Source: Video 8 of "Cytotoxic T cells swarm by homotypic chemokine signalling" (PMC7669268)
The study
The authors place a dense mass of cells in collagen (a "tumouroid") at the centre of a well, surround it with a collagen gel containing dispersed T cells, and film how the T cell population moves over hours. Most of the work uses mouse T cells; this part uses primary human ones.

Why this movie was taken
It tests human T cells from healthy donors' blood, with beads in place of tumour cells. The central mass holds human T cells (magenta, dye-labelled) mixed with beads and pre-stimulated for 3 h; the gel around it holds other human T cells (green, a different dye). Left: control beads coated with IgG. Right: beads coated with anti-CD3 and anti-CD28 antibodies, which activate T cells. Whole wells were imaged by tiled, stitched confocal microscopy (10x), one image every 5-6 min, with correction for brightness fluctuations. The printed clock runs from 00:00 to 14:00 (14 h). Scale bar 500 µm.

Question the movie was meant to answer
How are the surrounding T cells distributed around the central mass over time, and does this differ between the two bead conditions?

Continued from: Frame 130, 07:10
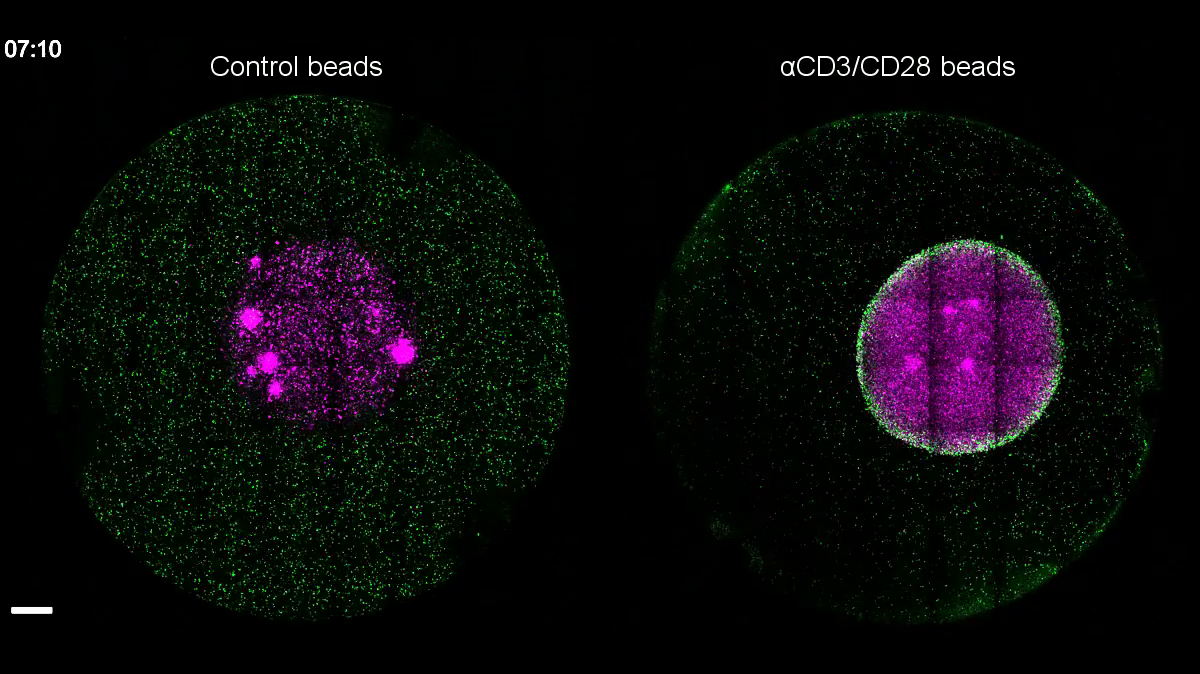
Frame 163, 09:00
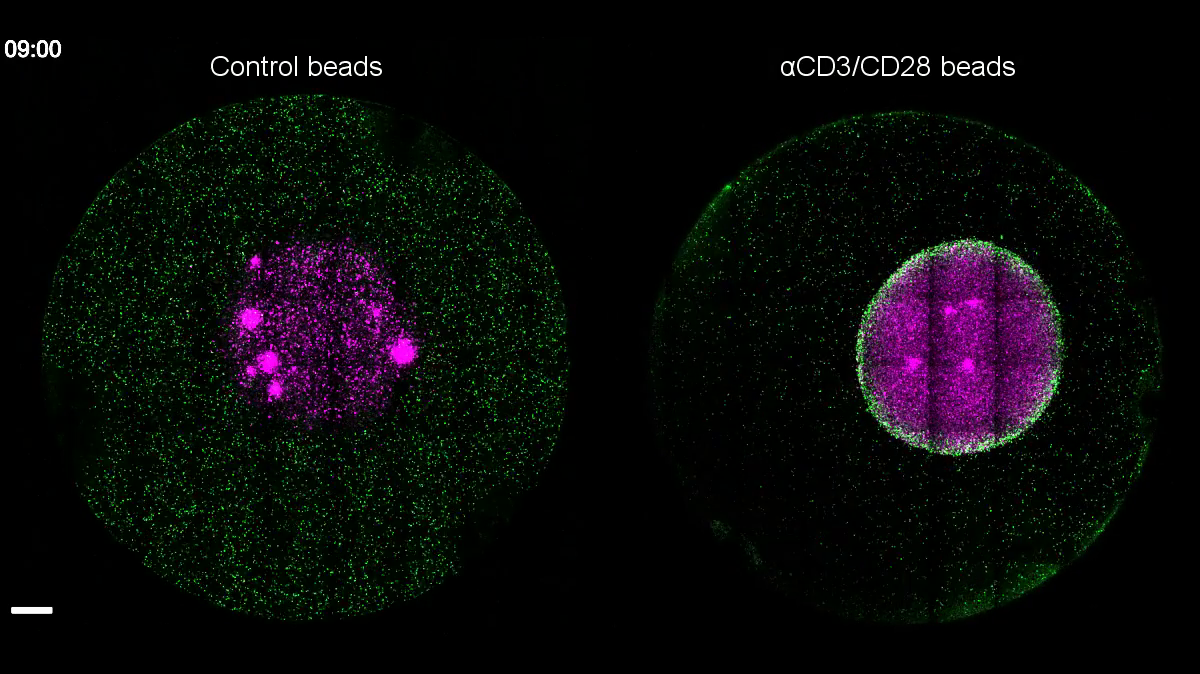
The outer T cells have almost filled the outermost layer of the activated mass and now spread deeper into its margin. The signal in the first 100 µm barely changes over these two hours, whereas the layers 100-200 and 200-300 µm inside the border gain about 13% and 20%. New cells are therefore still arriving, or cells already at the border are moving inward; total band signal rises by nearly a tenth, so both probably contribute.

The build-up is slowing. The attracting signal may be weakening, the outer cells may be desensitising to it, the supply of nearby motile cells may be running out, or the border may be near capacity. Cells that move inward would meet more activated T cells and beads. They could become activated themselves and relay fresh chemokine to cells farther out, but this movie does not report secretion.

The gel around the activated mass keeps thinning while the control gel does not. Around the control mass, the outer cells show no crowding at its border and the aggregates remain fixed. The contrast between conditions is thus stable, but it still does not separate long-range attraction from local capture.

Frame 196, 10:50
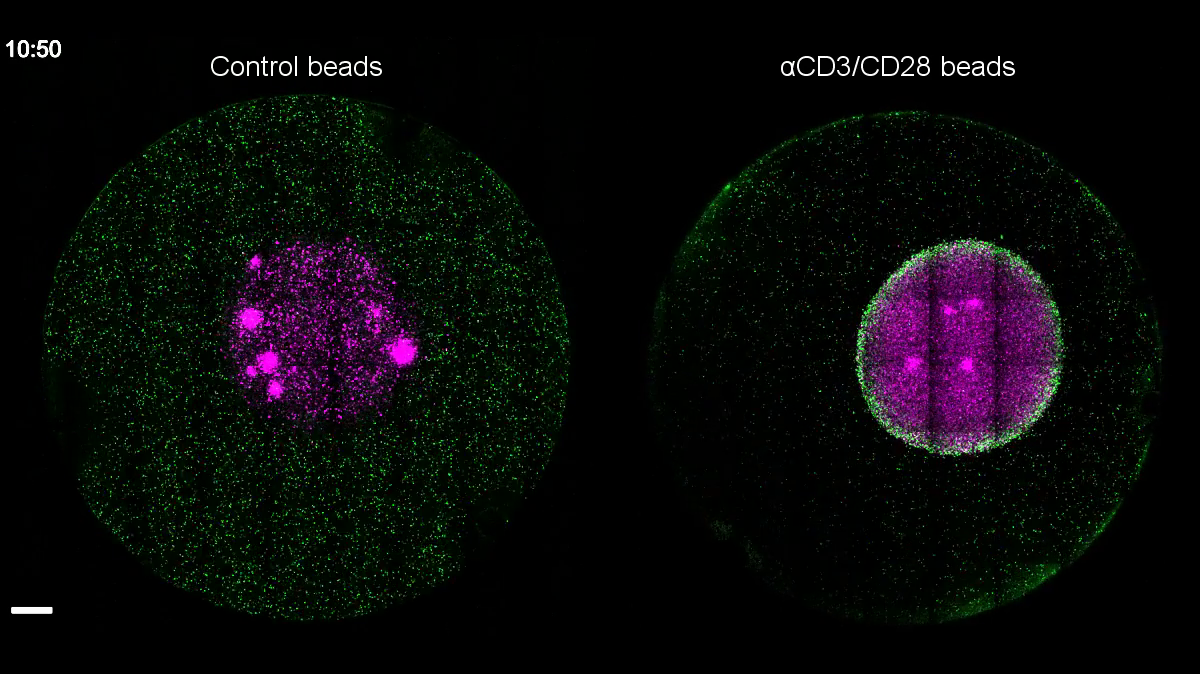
The outer T cells have stopped visibly increasing at the activated mass, yet those in the band go on moving inward. Total band signal changes by only about 2% over nearly two hours, and the outermost layer even loses a little, while the layer 200-300 µm inside the border still gains about a tenth. The inner half-height of the band shifts from roughly 130 to 145 µm. Net arrival has therefore nearly ended, or is masked by gradual dimming of this well, and the band is redistributing into the margin of the mass.

Scattered outer cells remain in the surrounding gel, so the supply is not exhausted. Those left may be poorly motile, lack the right chemokine receptor, or lie where any gradient has become too weak or flat to steer them. The slow advance, well under 10 µm per hour, is far below free crawling in collagen, which fits dense packing or repeated stops on activated cells.

Around the control mass, the outer cells remain dispersed without a border band, and the aggregates stay fixed.

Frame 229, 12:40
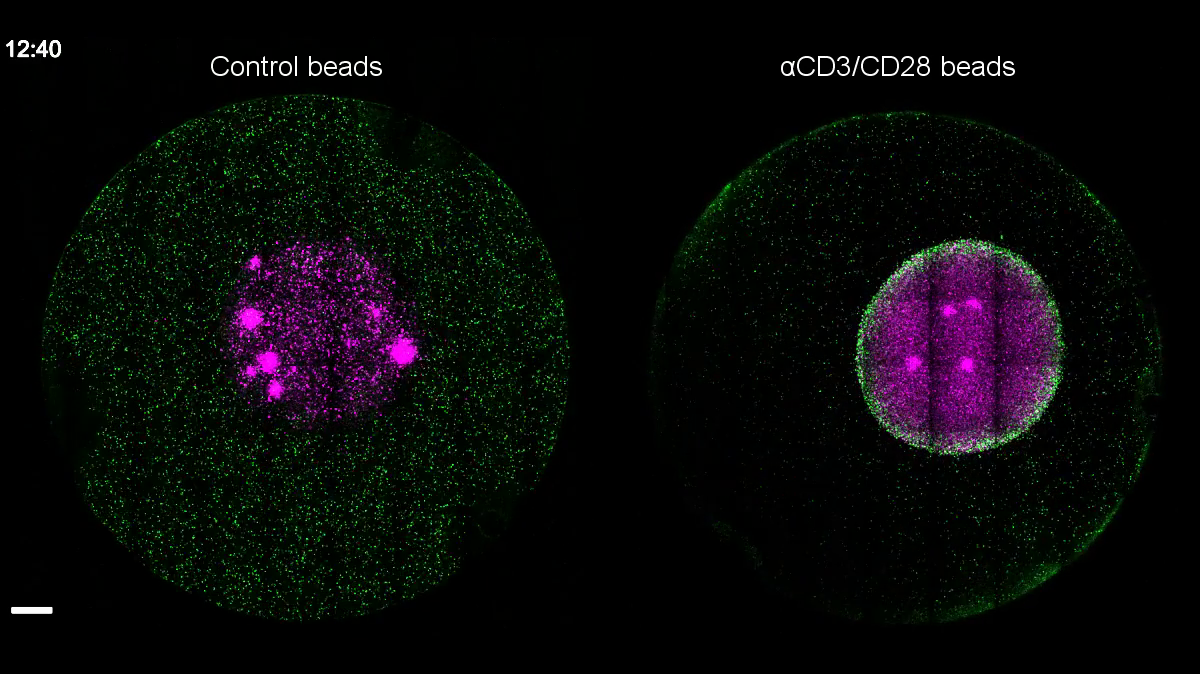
The outer T cells hold their numbers at the activated mass while continuing to spread slowly inward. The outermost layer dims by nearly a tenth, but the scattered cells of the same gel dim too, so this is not evidence of dispersal. The layers 200-400 µm inside the border do not dim with it, and the inner half-height of the band moves from about 145 to 155 µm. Recruited cells are therefore retained, by adhesion, persistent local chemokine or both, or replaced as fast as they leave, and some probably work their way farther in.

The band grades inward from a dense outer layer to sparser cells lying among central ones, rather than ending at a sharp line. That profile fits cells filtering slowly through a packed mass, with frequent arrests on activated T cells. The core still contains almost none of them.

Outer cells around the control mass still show no crowding at its border. Over 12 hours of crawling has not produced a band there, but this comparison cannot distinguish long-range attraction from local capture.

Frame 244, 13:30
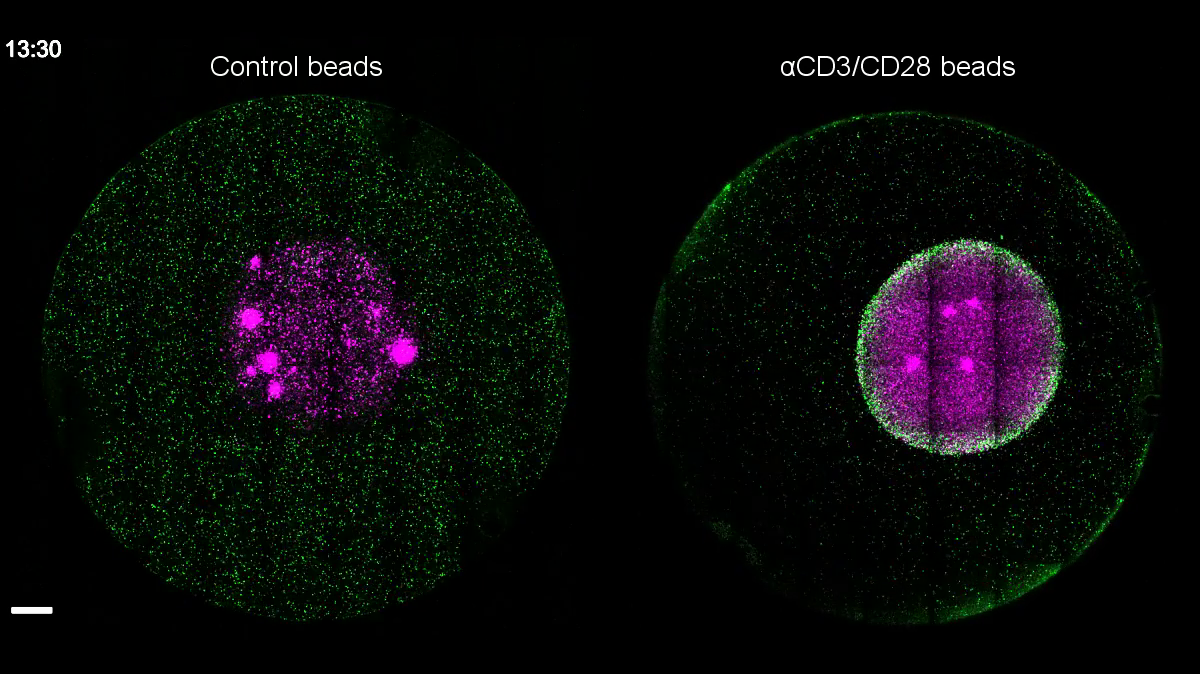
The T cell band around the activated mass persists with little measurable change over these 50 minutes. It stays closed and looks brighter at the end, but the scattered cells of the same gel brighten too, so no new arrivals can be inferred. Its inner half-height lies roughly 160-170 µm inside the border, which could be a small further advance, though the brightening blurs so short a step. The cells remain in the margin more than 13 hours in, probably kept by adhesion or lasting local chemokine, or by turnover that holds their number steady.

Outer cells around the control mass remain dispersed with no border band. One caution concerns the central masses themselves: between its aggregates, the control mass has sparser labelled T cells than the activated mass. Receptor stimulation remains the likeliest cause of the difference, but the number and packing of central cells could contribute, by changing total chemokine output or the surface available for capture.

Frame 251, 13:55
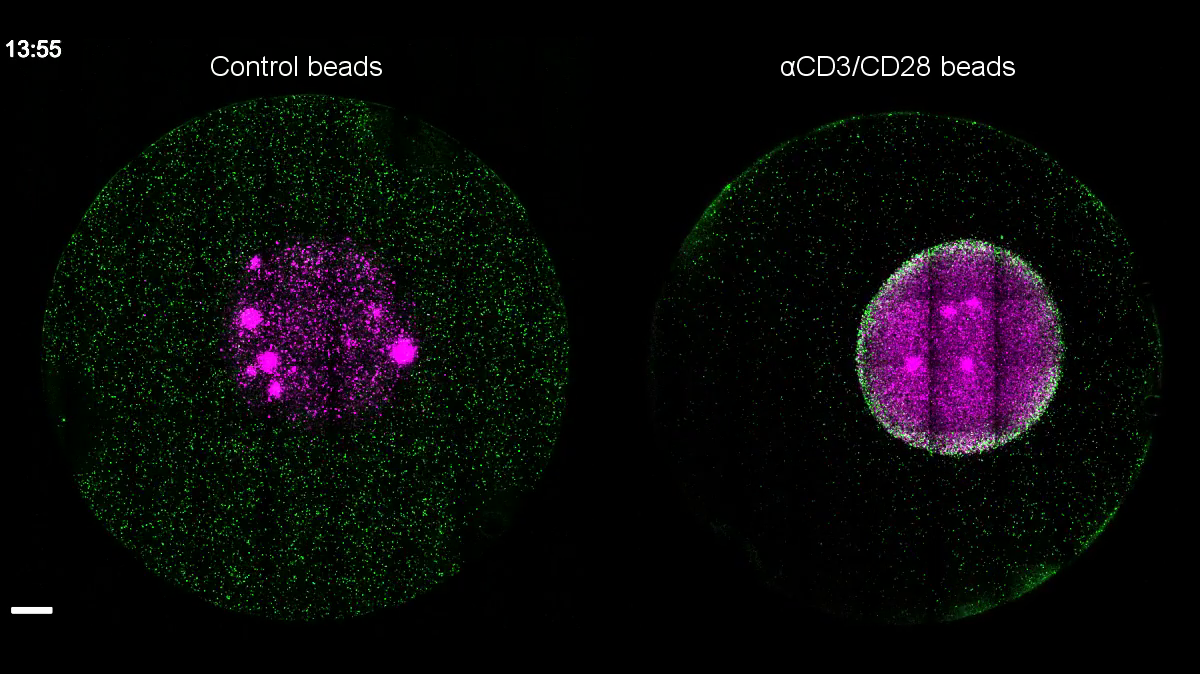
The T cell band around the activated mass persists, with no measurable net arrival, dispersal or inward advance over these 25 minutes. It looks thinner and paler, but the scattered cells in its gel dim too while the central cells' dye brightens across the whole mass. That shifts the balance of the two labels without requiring cells to leave the band or mix further. Outer cells around the control mass stay dispersed without crowding at its border, and its aggregates do not move.

Over nearly 14 hours, then, human T cells built a lasting band only around T cells given anti-CD3/CD28 beads. It grew fastest in the first hours, kept growing until about 09:00 and went on widening into the margin of the mass after that. With no tumour cells present, T cell activation is probably sufficient to start the build-up. Secreted chemokines such as CCL3 and CCL4 are plausible attractants, but separating attraction from local capture would need single-cell tracks or receptor blockade, and the unequal central packing remains a caveat.

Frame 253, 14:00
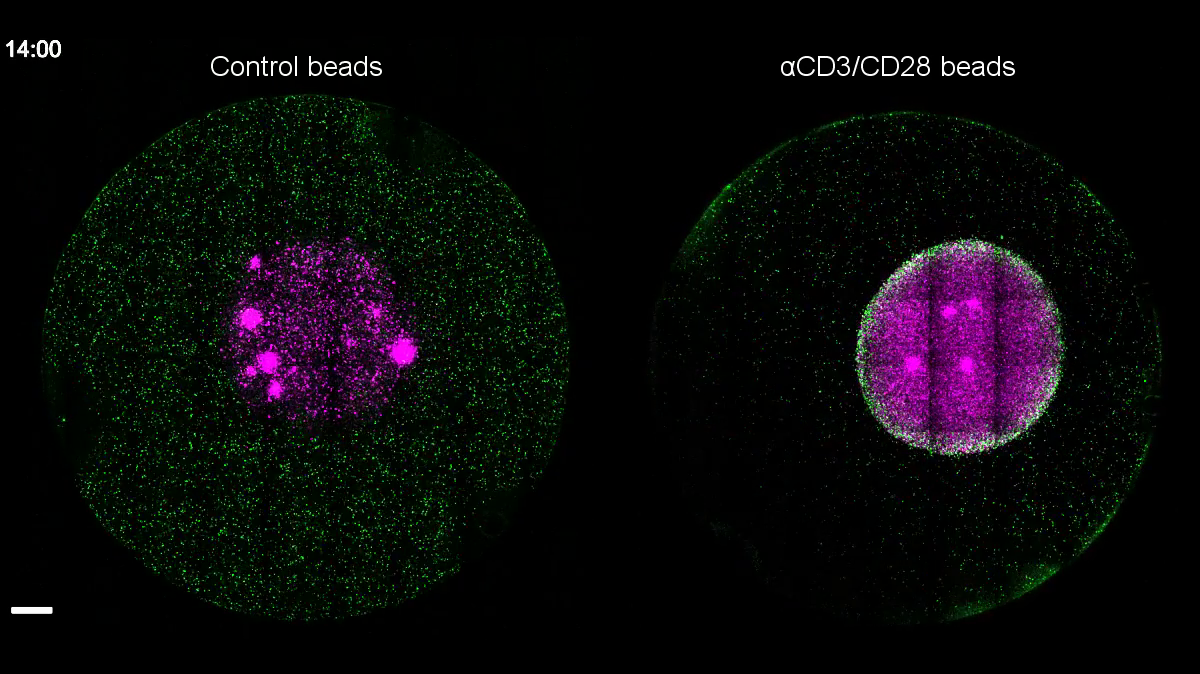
The T cell band around the activated mass does not change in these last five minutes: it stays closed and equally wide, densest at the border and thinning out over the next two to three hundred micrometres. Neither departure nor further mixing with central cells can be inferred from its slightly paler tone, which the scattered cells in the same gel share. Outer T cells around the control mass still show no crowding at its border.

The activated mass also contains a few compact clumps of central T cells, and these stay as fixed as those in the control. Recruited cells occupy the whole margin rather than visibly gathering around the clumps, so clumping of activated cells does not by itself seem to set where they stop. Distance from the border does, probably because movement through packed, activated cells is slow. The contrast between conditions thus lasts to the end, but with one well shown per condition, the movie alone cannot show how reproducible it is.

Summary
Each well pairs a central mass of human T cells and beads with T cells scattered through collagen. Anti-CD3/CD28 beads engage the T cell receptor complex and CD28. Human T cells stimulated this way are known to secrete CCR5 ligands [PMC2567041], the family that includes CCL3 and CCL4 and can steer other T cells, though this movie does not report secretion.

At 00:00 the outer cells were dispersed in both wells, apart from a thin pale rim already at the activated mass. That rim gained slowly but steadily within the first hour, was continuous around most of the mass by 03:30 and kept growing until about 09:00, when its total signal levelled off. The band also spread inward throughout: its inner half-height lay about 90 µm inside the border at 01:45, 110 µm at 05:20, 145 µm at 10:50 and 160 µm at 14:00, while the outline of the mass did not move. The core stayed nearly free of outer cells. The control mass never gained a band; outer cells only appeared slowly and sparsely in its margin.

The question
The surrounding T cells become concentrated at and just inside the border of the anti-CD3/CD28 mass but stay dispersed around the IgG mass. The movie answers the distribution question clearly for these two wells. The difference begins within the first one to two hours, is plain by 03:30 and lasts to 14:00. The cause is answered only partly. Activation of the central T cells, without tumour cells, is probably sufficient, but single cells cannot be tracked reliably at this interval, so long-range chemoattraction and local capture of random crawlers remain possible. The gel around the activated mass thins over the hours while the control gel does not. This fits recruitment, but the loss is similar near and far and coincides with brightness changes, so depletion is likely rather than proved. Unequal central packing and one well per condition also limit the conclusion.

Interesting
1. Recruited cells enter the mass, but slowly. The inner half-height of the band advances only about 5-7 µm per hour, whereas T cells in collagen can crawl at several micrometres per minute, so dense packing or arrest on activated cells probably slows them. Confidence in the inward spread is good; its cause is a guess. Close-up z-stacks with tracking, and a mass of the same density without activation, would test it.

2. The near gel does not empty faster than the far gel as the band grows. If the thinning is real, cells from a millimetre or more away must be refilling the near gel, which would favour long-range movement over capture of neighbours only. Confidence is low, because dimming of this well could give the same even loss. Single-cell tracks at short intervals, with CCR5 blocked in some wells, would separate these.

3. Compact clumps of central T cells become distinct in the activated mass over the first nine hours, without visible convergence. Activated T cells can aggregate through LFA-1 and ICAM-1 [PMC6143661]. Confidence is low to moderate, since focus may contribute and one control clump also sharpens. LFA-1 blockade with close-up imaging would test it.

4. Net arrival nearly stops after about 09:00 although scattered outer cells remain. The signal may wane, receptors may desensitise, or the remaining cells may be poorly motile, and slow dimming may hide some late arrivals. Adding fresh T cells late and measuring chemokines over time would help to tell these apart.

